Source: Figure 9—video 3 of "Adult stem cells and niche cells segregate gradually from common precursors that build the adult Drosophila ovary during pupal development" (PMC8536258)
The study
The authors use cell lineage marking, fixed images and live imaging of dissected Drosophila pupal ovaries to ask where the somatic cells of the adult ovary (escort cells, follicle stem cells and follicle cells) come from during pupal development.

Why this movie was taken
It follows a single somatic cell in a live ovary, isolated at 48 hr after puparium formation, around the stage when the first egg chamber forms. All cells carry a ubi-GFP transgene (green, no second marker). According to the paper, germline cyst nuclei are larger and paler green than somatic nuclei. The white arrow marks the tracked cell. The frames are individual z-planes containing that cell, not projections, so the plane shown can change as the cell is followed. Single panel; more than one developing ovariole may be in view. The ovary was imaged every 15 min for 14 h 45 min; the printed clock is hours:minutes. No scale bar is visible in the two frames supplied.

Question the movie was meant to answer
Where is the marked cell relative to the germline cyst and the surrounding somatic cells over time, and does its position change?

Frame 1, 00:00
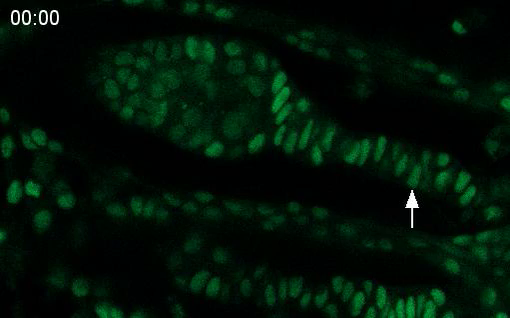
This is a developing ovariole in a pupal ovary, where germline and somatic cells are assembling the first egg chamber. Germline cysts, linked sister cells that include the future oocyte, mature toward the posterior of the germarium. To form an egg chamber, a cyst must leave enclosed in a somatic epithelium, the follicle cells. In adults, follicle stem cells in the germarium supply these cells. In the pupa, somatic cells also accumulate behind the germarium and continue into a basal stalk, so some early follicle cells could come from there. Following one cell tests whether these posterior cells hold their place or change position relative to the germline.

At the start, the cysts are still inside the swollen germarium, where large, pale ubi-GFP nuclei lie among smaller, brighter somatic ones. Elongated somatic nuclei crowd its posterior edge and continue into a narrow column, mostly lying across its axis, as expected of tightly packed, probably intercalating cells. The marked cell sits well down this column, with many somatic nuclei between it and the nearest cyst, so it is not touching germline nuclei in this plane. Strands of small, sparse nuclei alongside are probably sheath cells, and a neighbouring ovariole has a similar column.

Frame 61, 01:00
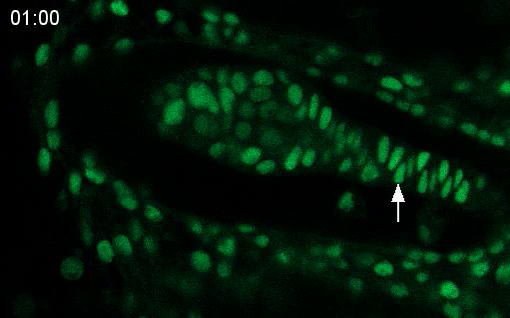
The marked cell stays in the posterior somatic column and has not reached a germline cyst. Its nucleus remains narrow, tilted across the axis and set against one side, with a neighbour occupying the other. Nearby nuclei form two staggered ranks rather than a single file, as expected if cells are packed side by side and could slip past one another, although no clear neighbour exchange can be followed within this hour.

The column between the cell and the germarium looks shorter, with fewer somatic nuclei in between. Part of this is a change of optical plane, mostly by 00:30, when the neighbouring ovariole left view and the germarium was cut through a smaller section. The plane is not the whole cause, because in a companion 3D reconstruction of this ovary the projected gap from the cell to the posterior cyst falls by about a third over the same hour. The column may be compacting as its cells pack together, but the whole ovary also shifted and could have tilted, so active migration of this one cell is not shown. Pale germline nuclei remain inside the germarium, so no cyst has visibly budded.

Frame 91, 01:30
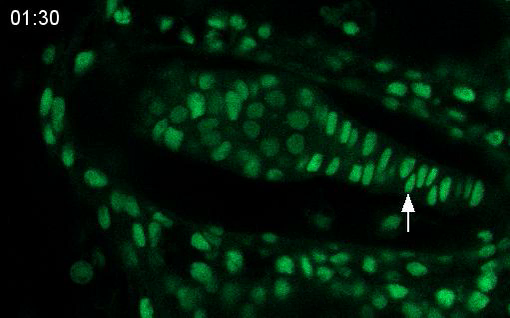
The marked cell keeps its place in the posterior somatic column, still on the same side with a neighbour beside it across the axis. Roughly four or five levels of somatic nuclei still separate it from the nearest pale germline nuclei, and the gap has not clearly shortened. The shortening of the first hour therefore does not continue at a comparable rate; if the cell is moving relative to the cysts, it is too slow to resolve in 30 minutes.

Germline cysts now show as large, round, pale nuclei filling the germarium almost to its posterior funnel, where narrow somatic nuclei flank both sides. This probably reflects a more central optical section rather than cyst movement, because the anterior somatic nuclei changed at the same time. No cyst has entered the column. Around the marked cell, nuclei remain tilted and interleaved, a packing that could allow cells to slip past one another, but no exchange can be traced.

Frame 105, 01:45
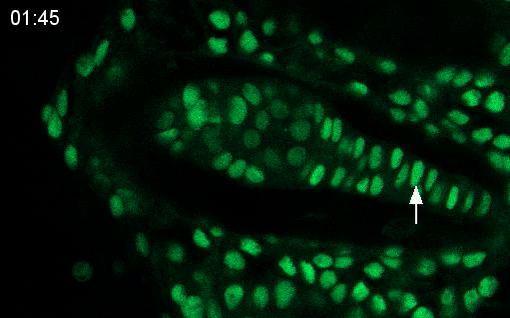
The marked cell now lies nearer the middle of the column and toward its opposite side, although its distance from the nearest germline nuclei is essentially unchanged. If the tracking is right, it moved roughly one nuclear length across the column without advancing along it. Its nucleus also appears longer and brighter, and the neighbour that shared its level is no longer distinguishable beside it.

Sideways movement of this kind would fit intercalation, in which side-by-side cells wedge between one another as the stalk is remodelled. The evidence is ambiguous, however: many surrounding nuclei changed together, so the optical plane has shifted. The neighbour may have left the plane rather than exchanged places, and the arrow's identification is needed to tell the two nuclei apart.

The farthest nuclei of the column now look closer to single file, while paired ranks persist nearer the germarium. The large, pale cyst nuclei remain inside the germarium, with no sign of budding.

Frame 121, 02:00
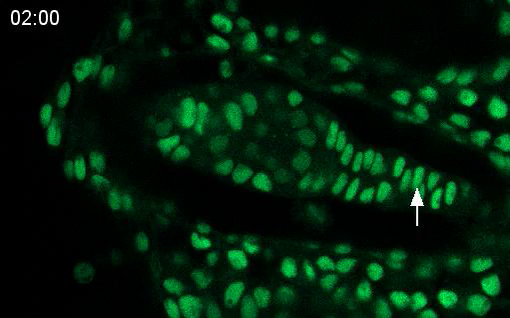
The marked cell holds its place in the posterior column, and its immediate neighbourhood is stable. The same slanted nucleus lies on its germarium side, with a second set against the column's edge and another just behind it, so no neighbour exchange is evident in these 15 minutes. The apparent sideways step by 01:45 has not continued. A dimmer nucleus is now partly visible at its level across the axis, so a neighbour leaving the optical plane could account for at least part of that change.

Nearer the germarium, somatic nuclei form two clear ranks along opposite sides, with a nucleus-poor strip between them. That strip is probably occupied by cell bodies reaching across the axis, as in a stalk not yet resolved to single file. The single-file look farther back is not supported: nuclei behind the marked cell are staggered, and the farthest have left the plane. Pale cyst nuclei remain inside the germarium, no closer to the marked cell.

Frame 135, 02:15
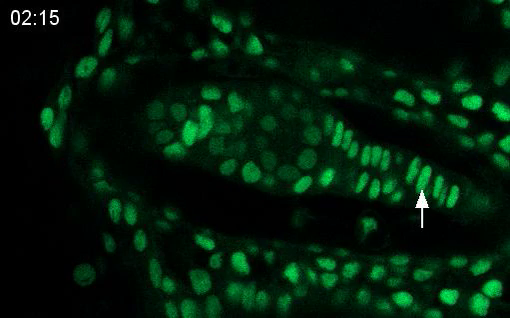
The marked cell keeps its place in the posterior column, no closer to the germline. It and the nearest pale cyst nuclei appear to have shifted together by a small, similar amount, so the ovariole as a whole probably moved or was refocused rather than the cell migrating. No cyst has entered the column.

Around the marked cell, nuclei now look more like a single row. Its nucleus and the one next to it on the germarium side lie as long, parallel slants across much of the column, where two staggered nuclei sat on that side at 02:00. Nearer the germarium, two opposed ranks remain. This would fit intercalation proceeding further from the germarium first, but a dim nucleus still partly underlies the row behind the marked cell, and nuclei throughout the germarium also changed with the optical plane. One plane cannot show whether the missing neighbour was displaced or lies above or below.

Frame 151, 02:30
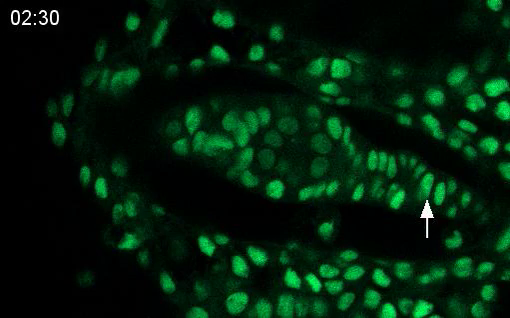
The marked cell stays in the posterior column, and no germline cyst has entered it. The nearest pale cyst nuclei lie perhaps one nuclear width closer, but this is not convincing evidence of migration: the optical plane changed, and bright somatic nuclei now occupy much of the anterior germarium where pale germline nuclei were seen.

Around the marked cell, the long, parallel nucleus on its germarium side is no longer distinguishable, and small nuclei line one edge there instead. One elongated nucleus still lies directly behind it, but farther back small nuclei sit staggered toward both edges. The single-row arrangement at 02:15 was therefore probably specific to that plane, and the idea that intercalation is further along away from the germarium is weakened. The column is better read as several cells thick, with packing that varies with depth. Nearer the germarium the two opposed ranks persist, so this part has not resolved into a single-file stalk.

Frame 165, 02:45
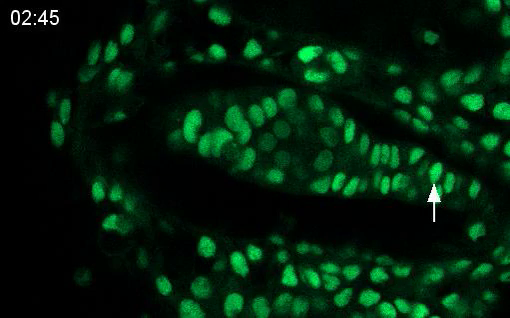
The marked cell again holds its distance from the germline. It and the nearest pale cyst nuclei shifted together by a similar amount, so the ovariole probably moved or was refocused. The slight approach suggested at 02:30 gains no support, and no cyst has entered the column.

The marked cell's nucleus now looks shorter and rounder and sits nearer one edge of the column, with another nucleus partly visible across the axis from it. This supports a column at least two cells wide here. The shorter profile could mean that the cell has shifted sideways or changed shape, but a different slice through a tilted nucleus is simpler, because the small nuclei on its germarium side also gave way to one larger, wedge-shaped nucleus.

Closer to the germarium, three parallel, elongated nuclei keep their order despite the plane change. That local stability argues against rapid neighbour exchange there. Opposite them, somatic nuclei form a clearer rank, so this region remains two-sided rather than single file.

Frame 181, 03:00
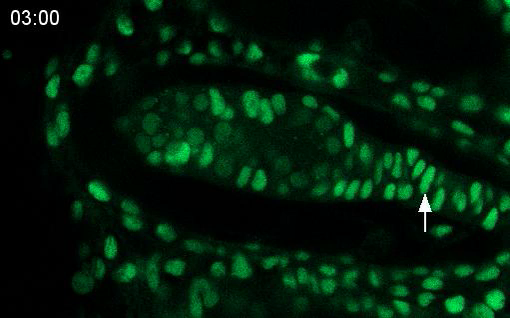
The marked cell stays in the posterior somatic column, behind several levels of somatic nuclei, and no germline cyst has entered the column. The gap to the nearest pale cyst nuclei looks up to about one nuclear width shorter, but different germline nuclei may be in view, so this is not good evidence of advance. The germarium is cut through a different depth: pale germline nuclei now occupy its anterior, where bright somatic nuclei dominated at 02:45.

The marked nucleus is again long and slanted, with a parallel nucleus beside it on the germarium side, much as at 02:15. This return supports the view that its rounder profile at 02:45 was a different slice through a tilted nucleus rather than rounding of the cell. The next nucleus behind it sits toward the opposite edge, and those farther back are staggered, so the column is still not single file. Two opposed ranks persist nearer the germarium, consistent with stable packing and slow rearrangement, if any.

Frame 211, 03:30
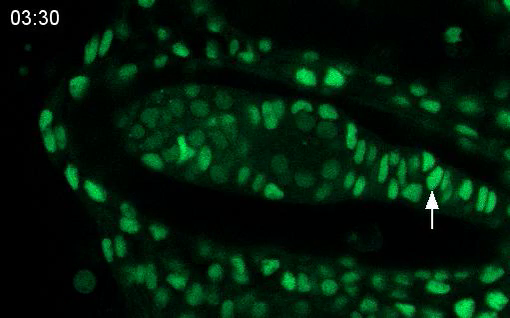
The marked cell remains in the posterior somatic column, with several levels of somatic nuclei between it and the germline. The nearest pale cyst nuclei are no closer, so the shorter gap suggested at 03:00 was probably an effect of which germline nuclei were in plane.

Its nucleus becomes shorter and broader in two steps, while the parallel neighbour disappears and a wedge-shaped nucleus lies against it on the germarium side. This resembles 02:45, so another slice through the same packed cells is likelier than repeated rounding or neighbour exchange. Dim nuclei directly behind it and a broad one across the column still support a multilayered stalk.

In the posterior germarium, a group of pale nuclei is now seen well spaced, with somatic nuclei along both flanks, probably the most mature cyst. Farther anterior, pale nuclei are smaller and more crowded. Between the two, a close pair of somatic nuclei projects inward from one flank, while this plane shows no complete partition. In a companion movie of the same ovary, somatic nuclei already reach across this boundary at another depth by 03:15 to 03:30, so the posterior cyst is probably being set apart from younger germline already, although no egg chamber has left the germarium.

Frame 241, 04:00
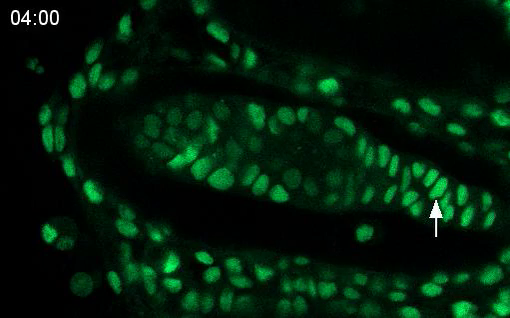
The marked cell keeps its place in the posterior column rather than advancing. It and the nearest pale cyst nuclei shift slightly together, leaving their separation essentially unchanged and several somatic nuclei still between them.

Its nucleus is long and slanted again, with a parallel one on the germarium side. In that same position, the wedge seen at 03:30 becomes a small round profile and then this elongated one, so all three are probably slices through one persistent neighbour. That makes the neighbour's apparent disappearance at 03:30 doubtful and argues for stable contacts over several hours.

Behind the marked cell, nuclei that looked nearly single file at 03:30 now appear as staggered pairs, and two ranks extend toward the germarium. The stalk therefore remains at least two cells wide on both sides of the marked cell, with no sustained intercalation to single file.

Somatic nuclei line the posterior cyst's flanks, and one still projects inward on its anterior side. The partition is incomplete in this plane, and the cyst has not narrowed off from the germarium.

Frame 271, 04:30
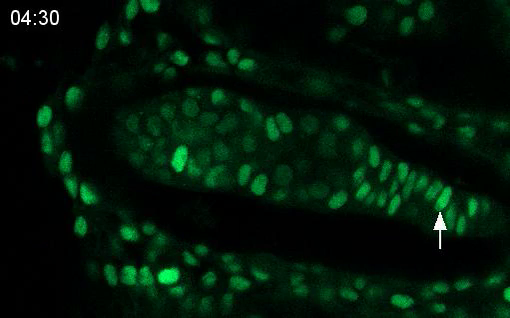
The marked cell keeps its place in the posterior column, with several levels of somatic nuclei still separating it from the germline. It is no closer to the pale cyst nuclei and, if anything, lies slightly farther away. That small difference does not establish backward migration, because the optical plane also shifted and bright anterior somatic nuclei gave way to crowded pale germline nuclei.

The parallel neighbour on its germarium side is lost from view at 04:15 and back in the same position by 04:30, only dimmer. It probably stayed in contact at another depth, which strengthens the case for stable packing here.

From this neighbour toward the germarium, a short series of slanted nuclei now lies side by side along one edge, with little opposite except a faint profile. Behind the marked cell, nuclei remain staggered across both edges, so this is not convincing single-file intercalation. On the posterior cyst's anterior side, a close pair of elongated somatic nuclei extends inward from one flank at 04:15 and 04:30. It probably forms part of a boundary with the younger germline, but the boundary is open in this plane and no budding is visible.

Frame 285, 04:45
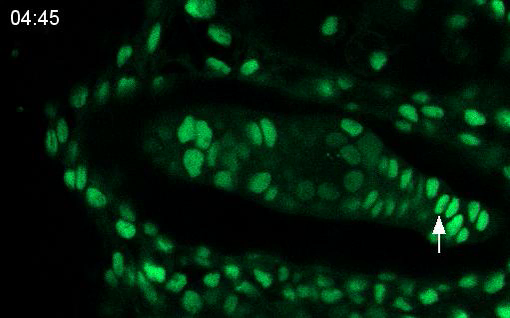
The marked cell remains in the posterior somatic column, but a large change of optical plane makes this a weak test of movement. The nearest pale cyst nuclei look roughly two nuclear widths closer, with about four levels of somatic nuclei between rather than six. However, different germline nuclei are now in view, and clustered bright somatic nuclei replace many of the pale ones farther anterior, so an approach is not established in this one step. One large, evenly pale profile on the cyst's flank may not be germline at all: a somatic cell in mitosis, with its nuclear GFP spread through the cell, would look like this.

The marked nucleus is shorter, and its close parallel partner now lies behind it rather than on its germarium side. The two cells could have swapped order, but a neighbour from another depth, or difficulty telling this closely packed pair apart, is likelier in one 15-minute step.

Opposed somatic ranks with a nucleus-poor strip between them are again clear beside the posterior cyst, and staggered nuclei lie behind the marked cell. The one-sided row at 04:30 was therefore probably a slice effect. No cyst has entered the column.

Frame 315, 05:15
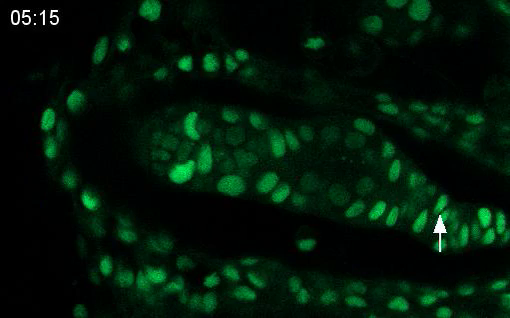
The posterior cyst is now gaining on the marked cell. The shorter gap seen at 04:45 has persisted, where earlier approaches reversed within a frame or two. Pale nuclei of the posterior cyst and several somatic nuclei farther anterior shift posteriorly together while the marked cell stays put, with only three or four somatic levels now left between them. A companion 3D reconstruction of the same ovary supports this: the cyst's posterior edge advances by about three somatic nuclear widths between 04:45 and 05:15, mostly by 05:00, and the marked cell hardly moves. The cyst, rather than this cell migrating forward, therefore accounts for most of the approach. What drives the cyst is not visible.

Its neighbours fit slow slippage better than rapid exchange. The nucleus on its germarium side persists as a fainter profile, and the bright partner behind it is still there at 05:00, then lost among dim profiles.

Somatic nuclei now line both edges of the funnel leading to the marked cell, which sits along one edge. On the cyst's anterior side, elongated somatic nuclei again reach inward from one flank. Farther anterior, curved somatic nuclei lie against small, crowded germline nuclei, probably escort-cell precursors around younger cysts.

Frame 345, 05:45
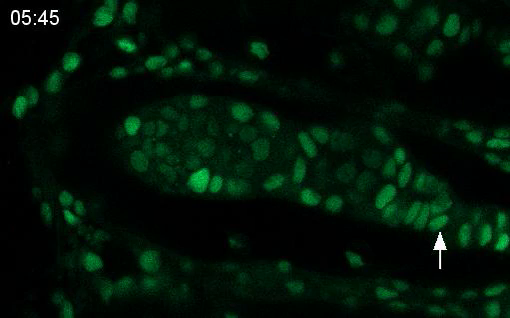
The posterior cyst keeps closing on the marked cell, which does not itself advance. The nearest pale nuclei in this plane are no closer, because a somatic cluster now fills the view behind the cyst. In a companion 3D reconstruction, however, the cyst's posterior edge moves on by about one to two nuclear widths, leaving roughly six between them, half the gap at 04:30.

The clearer change in this plane is across the axis. The marked nucleus goes from one edge of the funnel to the opposite edge by 05:45, mostly after 05:30, with a row of slanted nuclei on its germarium side. This could be lateral repositioning among packed cells, though a changing plane and uncertain tracking could also explain it. It now lies at the rear of a rounded somatic cluster behind the posterior cyst, the kind of position from which a cell could join early follicle cells.

Slanted somatic nuclei extend inward on the cyst's anterior side, as a close pair also did from 04:15 to 05:15. Because they recur through several plane changes, they are probably a real, partial partition between this cyst and the younger germline. The outline has not narrowed to a clear neck, so budding is only beginning at most.

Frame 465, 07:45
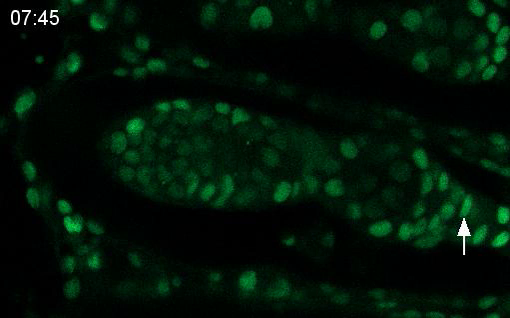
The posterior cyst is moving out of the swollen germarium, and the marked cell travels with the tissue behind it. By 07:45 both lie roughly one to two nuclear widths farther posterior, and the gap between them is only slightly shorter, with about two or three somatic levels left. The cell is therefore not clearly migrating toward the germline through stationary neighbours. It also comes closer to the next nucleus behind it, which would fit the column being packed as the cyst advances.

Between 06:15 and 06:45 the marked nucleus leaves the edge it had reached at 05:45 and stays nearer the middle through several plane changes, so slow lateral rearrangement is plausible. Somatic nuclei now line both flanks of the cyst and converge on this cell, like a cup of future follicle cells, though contact with the cyst is not seen.

The anterior partition becomes more complete: somatic nuclei reach most of the way across the narrowing waist at 06:30, 07:00 and 07:30, as expected of a budding cyst being set apart. At 07:45 they give way to a diffuse pale area. This need not be germline tissue reconnecting the two, because a companion movie of this ovary marks a somatic cell in mitosis here at that time, when nuclear GFP spreads through the cell. Somatic cells at the waist are thus still dividing.

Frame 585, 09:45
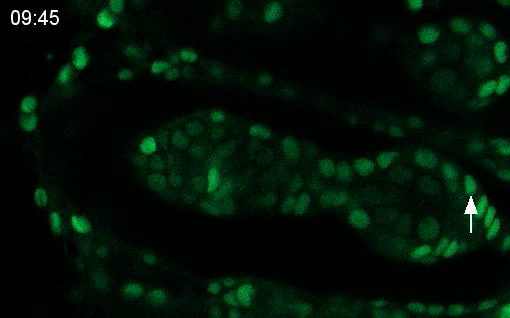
The budding cyst is reaching the marked cell, which now appears to be joining its somatic covering. Since 07:45 the nearest pale germline nuclei have moved posteriorly, while the marked cell has barely moved along the axis, shifting only slightly across it. The gap has roughly halved. Several somatic nuclei still crowd between them at 08:15, but few remain by 08:45. A narrow nucleus lies against the marked cell's germline side at 09:15, and only faint profiles remain there at 09:45.

The marked cell now sits in a curved row of somatic nuclei running from the cyst's flank around its posterior end, as expected of an early follicle cell. Probably the cyst pushes into the posterior somatic cells as they spread over it. Some intervening nuclei may simply have left the plane, and without membrane labelling direct contact is unproven.

Anteriorly, the waist has deepened and somatic nuclei converge from both sides. Pale tissue seems to cross the neck in some planes, including 09:45, but somatic nuclei bridge much of it at 08:00 and 08:15, and at 09:45 companion planes of this ovary show somatic nuclei in the neck at another depth. The cyst is therefore probably already largely separated by somatic cells.

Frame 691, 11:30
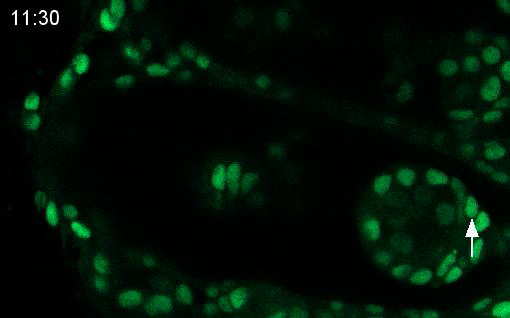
The cyst is now closed off as the first egg chamber, and the marked cell is part of its follicular covering. At 10:00 pale tissue still fills the neck in this plane. By 10:15 somatic nuclei crowd across it, and from 10:30 a row of rounded nuclei lines the cyst's anterior side while the neck narrows to a slender somatic bridge. The closure looks abrupt mainly because the plane moved toward the ovariole's surface, cutting both germarium and neck smaller; in companion views of the same ovary, somatic nuclei lie in the neck at other depths at 09:45 and 10:00, and the neck thins more gradually to a chain of somatic nuclei by 11:00. That bridge is a probable forerunner of an interfollicular stalk. The germarium's near disappearance at 11:30 is likewise a change of plane, so it does not show detachment.

The marked cell stays on the posterior flank, between a follicle nucleus on its anterior side and another toward the basal stalk. No somatic nucleus lies between it and the germline in these planes, supporting direct contact, though membranes are unseen. Its shift follows the chamber, so it now keeps its place in the epithelium. Overlapping nuclei elsewhere at the posterior end suggest the monolayer there is unfinished.

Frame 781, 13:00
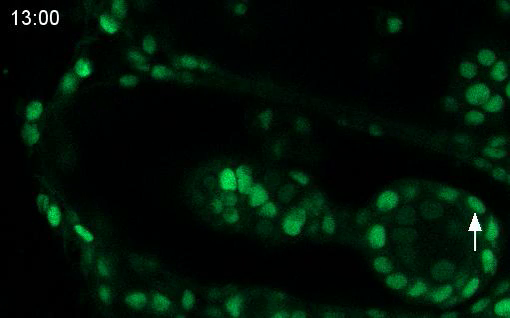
The first egg chamber's follicular covering is becoming a more orderly single layer on the marked cell's flank, and the marked cell is settled in it. At 11:30 its nucleus overlapped the next one toward the basal stalk. That neighbour now lies about a nuclear width away on the same contour, and the marked nucleus sits farther from the posterior pole, flattened along the cyst surface. Stacked cells probably spread and wedge into the epithelium, carrying this one slightly along the flank, although the plane is still changing.

Near the pole, layering is not yet resolved. An outer nucleus draws close by 12:15 and a tight pair is seen at 12:45. At 13:00 the pair appears as one broad profile with a shoulder, so the second nucleus probably still lies behind the first rather than having intercalated. Small outer profiles also underlie the layer elsewhere at this end.

The germarium is back in view from 11:45, still joined to the chamber by a slender bridge, confirming that it had not detached. Somatic nuclei still line the chamber's anterior side, and a faint one now lies in the bridge, as expected of a forming stalk.

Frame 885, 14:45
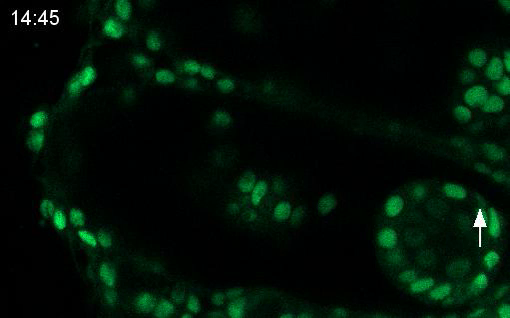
The marked cell ends the movie still in the first egg chamber's follicular epithelium, between the same anterior and posterior neighbours. Its nucleus thins to a narrow profile along the cyst surface from about 13:15 and is only a dim sliver at 14:30 and 14:45. It may be flattening, but it is probably mostly slipping out of plane, as its neighbours stay bright. A cell that began several somatic levels behind the germline has therefore become a probable follicle cell without visibly entering the germarium, supporting a posterior source for some early follicle cells.

The chamber's covering is largely one nucleus thick. Near the posterior pole, the paired profile is still double at 13:15 and 13:30 before only one remains, and a small extra nucleus appears intermittently between its neighbours from 13:30 to 14:15. Both could be last cells wedging into the layer or nuclei passing through the plane, so a finished monolayer there is not proved.

At the germarium's posterior tip, overlapping somatic nuclei give way to a short row, and one lies apart in the gap by 14:15, possibly a stalk precursor. The bridge fades as the germarium leaves the plane, so detachment is not shown.

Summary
A germline cyst leaves the germarium by becoming enclosed in somatic cells. Here, the cyst advances onto cells waiting behind the germarium, and they become part of its covering. After a first hour in which the column shortens as the whole ovary shifts, the marked cell stays until about 04:30 in a column at least two cells wide, roughly a dozen nuclear widths behind the posterior cyst. Many apparent neighbour changes reverse with the plane, so packing is probably stable. The cyst then moves posteriorly while the cell stays almost still: about half the gap is gone by 05:45, and by 09:45 the cell lies in a curved somatic row around the cyst's posterior end. From 05:45 to 07:45 the two move on together.

Separation from the younger germline is gradual. Somatic nuclei project inward on the cyst's anterior side by 03:30, reach most of the way across the waist at 06:30 to 07:30, and the first egg chamber is closed off by 11:30 with a somatic bridge to the germarium. The covering then becomes largely one nucleus thick, still holding the marked cell at 14:45.

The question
The movie answers this partly, but the overall direction is clear. The marked cell begins posterior to the germarium, separated from the cyst by several somatic nuclei (00:00 to 04:30), and ends on the posterior flank of the first egg chamber (11:30 to 14:45). Its position relative to the germline therefore changes, in two main steps, 04:30 to 06:00 and 07:45 to 09:45, both mainly because the cyst approaches it. A companion 3D movie of the same ovary shows that this is not just a change of plane. The cell does not visibly enter the germarium. This supports a posterior source for some early follicle cells. Independent clone tracing found posterior patches on the oldest follicle that may come from basal stalk cells (PMC13535104). Changing single planes leave its route between neighbours, and its identity at 04:45 and 05:45, less certain. Direct cyst contact is inferred without membrane labelling, and one cell cannot show how common this route is, although a companion movie at 55 h also shows stalk cells coming closer to a cyst.

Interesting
1. Somatic nuclei lie across the column early (00:00, 02:15) but often along the cyst surface in the finished covering. Cyst contact may reorient and spread these cells. The pattern is fairly clear, its cause a guess. Membrane and polarity markers in three dimensions, or ovaries lacking germline, would test it.

2. The cyst moves into somatic cells that had seemed stable for hours, starting after 04:30. It may be pushed from the anterior, or drawn in by somatic adhesion and spreading. Confidence is good for the relative motion, low for the force. Laser ablation of cells ahead of or behind the cyst, or altering myosin or cadherin in somatic cells alone, could separate these.

3. The cells that close the neck may have a different origin from the posterior covering. The apparent filling of the neck within 30 minutes (10:00 to 10:30) is mostly a change of plane, because somatic nuclei are there hours earlier. In a companion movie, one cell that starts on the posterior of this cyst is passed by it, divides around 07:45 to 08:15, and ends near the neck, so some neck cells may be ones the cyst moved past. One cell is weak evidence. Photoconverting flanking, anterior and posterior somatic cells before budding would trace which ones close the neck.

